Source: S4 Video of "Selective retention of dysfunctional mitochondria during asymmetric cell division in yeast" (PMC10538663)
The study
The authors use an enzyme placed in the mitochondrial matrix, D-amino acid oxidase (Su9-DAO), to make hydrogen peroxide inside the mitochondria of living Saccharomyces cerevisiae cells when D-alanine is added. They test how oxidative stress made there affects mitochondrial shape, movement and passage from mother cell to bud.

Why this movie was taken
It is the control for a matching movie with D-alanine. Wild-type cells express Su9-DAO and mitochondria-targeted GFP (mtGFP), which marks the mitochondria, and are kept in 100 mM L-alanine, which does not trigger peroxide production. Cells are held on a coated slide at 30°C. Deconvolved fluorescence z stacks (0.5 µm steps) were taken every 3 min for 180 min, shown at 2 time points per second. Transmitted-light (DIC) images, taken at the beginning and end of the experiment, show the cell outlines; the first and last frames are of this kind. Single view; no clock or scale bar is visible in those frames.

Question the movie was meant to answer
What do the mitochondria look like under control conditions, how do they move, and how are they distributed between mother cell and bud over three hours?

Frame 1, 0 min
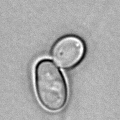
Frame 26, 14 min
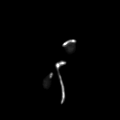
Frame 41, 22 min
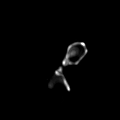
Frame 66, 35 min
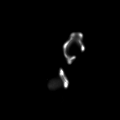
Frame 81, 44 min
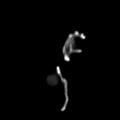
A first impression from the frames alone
The mother empties her far half of mitochondria around the end of the first division, then refills it in about one time step and keeps it filled. Frames: at 14 min the mother's long tubule reaches well toward her far pole. By 20-22 min that end is gone and all her mtGFP lies in the neck-side half. It stays there as a short loop through 41 min. At 44 min one thin tubule spans to the far pole, and mitochondria are then seen at that pole in every later frame, including while the bud is stocked. Established: mother-tip and cortical anchors normally retain a maternal share. Inference: the same mother used two retention states in successive divisions. Far-pole anchoring was absent or released around the first separation and switched on abruptly about 20 min later. The one-step change suggests a loop unfolding along a track and being captured, rather than slow growth.

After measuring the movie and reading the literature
One yeast mother's mitochondria fold, then unfold
In one control yeast cell, the mother's mitochondria drew up beside the bud neck as the daughter separated, stayed there for about half an hour, then within three minutes reached the far end of the cell and stayed there, but two other mothers seen separating did not do this.

What is seen, in one mother cell, is clear. Her mitochondria leave the far third of the cell by the second fluorescence time point, stay on the neck side for ten consecutive time points, reach the far pole within one 3-min step, and are there in all fifty time points that follow. The result is the same with three choices of cell axis and at a threshold of 6 grey levels. Because the file opens with a 25-frame transmitted-light hold, the true times are 3-30 min for the gap and 33 min for the return.

The tests that would make this a rule are missing or negative. No second wild-type L-alanine separation was available. In the two other mothers seen separating, one in D-alanine (S5) and one fission/fusion mutant diploid (S8), the far pole is kept around separation: 0 of 2 repeat it. S5 does reach zero once, at 177 min, far from separation.

Folding and unfolding is an inference. Mean maternal signal is not lower during the gap, and a doubled strand is visible before a thin tubule spans the cell. Against this, the total jumps from a gap mean of 12.9k to 18.6k at the very step of unfolding and falls to 8.9k at the next, gap frames are more often saturated, and later totals vary about four-fold. These are processed display data.

The cause was not tested. Mother and daughter mitochondria are still bridged at 6 min and separate from 9 min, so neck-directed pull at cytokinesis is plausible; Myo2 is known to gather at the neck then, with ends of wild-type tubules. But the retraction also falls in the first step after washing, medium change and start of imaging, and chance movement of a free tubule remains possible. Two retention states in successive divisions are not shown: the last 20% of the mother was already empty at the first image, and the second separation is unproven.

The source paper uses this movie as a motile control. The L-alanine panels of Figs 2, 3, 4 and S2 Fig are snapshots and do not plot far-pole occupancy. The nearest known work describes Mfb1 anchoring at the mother tip against bud-directed pull, and timed release at the bud tip. What is left as new is the timing in a single wild-type mother. Many untreated wild-type mothers, imaged from well before cytokinesis with Mfb1 and actin markers, would decide it.

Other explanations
Probabilities for rivals 1 and 2 concern cause and share the rest with the neck-pull cause (about 40%); rivals 3-5 would overturn fold/unfold. (1) Response to concanavalin A seeding, three washes, fresh 100 mM L-alanine medium or onset of illumination, about 25%. For: retraction falls in the first 3-min step. Against: S1 and S5 do not lose the far third at the start of imaging (S1 0 empty points of 30, S5 0 in the first 58, drift-interpolated axis), though S1 lacks Su9-DAO and L-alanine and S5 is in D-alanine. (2) Chance wandering of an unanchored tubule, unrelated to the cell cycle, about 30%. For: n = 1 and 0 of 2 other separations repeat it; published motion looks mostly random outside bud entry (PMC10703421). Against: ten consecutive near-neck points then 50 of 50 far-pole points. (3) Mitochondria outside the z range or cut by background reduction, about 10%. For: slice number not stated, background reduction was used, total jumps at 33 min. Against: empty at threshold 6, mean maternal signal not lower. (4) Drift, about 2%: ten empty points under all three axes. (5) Loss of matrix GFP and new growth, about 8%: the 33-min jump fits it, the 36-min fall and one-step appearance do not.

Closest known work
Nearest: PMC4742906 (opened, passages): mother-tip mitochondria are enriched and anchored by Mfb1, spring back when pulled, Mfb1 stays on mother-tip mitochondria throughout the cell cycle, mfb1-delta shifts mass toward the neck, and 40% of bud-tip-anchored mitochondria are released 30 min before cytokinesis. Same: bud-directed pull against tip anchor, cell-cycle release. Differs: release is at the bud tip; a wild-type mother tip empty for about half an hour was not found in passages read. PMC9010424 (opened, passages): wild-type tubule ends often co-localize with Myo2 at the neck and wild-type stacking is transient; in dma1 dma2 mutants mitochondria are pulled back from bud tip to neck. Differs: no maternal far-pole timing in passages read. PMC5766657, PMC8627559, PMC10703421: opened in passages; tethers, order of entry, random motion; none read describes this. Simon 1997 (listed) not opened. Left as new: only the timing in one wild-type mother.

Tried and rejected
Spliced or repeated frames: simple 5-frame holds. Low threshold and gain: still empty. Fixed-axis scores for S1 (9 empty of 30) and S8 (22 of 41) in a check looked like emptying, but DIC overlays showed drift; with drift-interpolated axes S1 is 0 of 30 and S8 0 of 41 empty (the wide S8 strip may include neighbouring signal, but the images show the pole tubule through separation). S5 fixed axis 0 of 61 empty was not drift-corrected; corrected it is 1 of 61, at 177 min, long after separation, with values 12, 5, 0 and 2 at 171-180 min. Automatic neck bridging flickers with threshold. Drift correction is a straight line between two DIC positions read by eye.

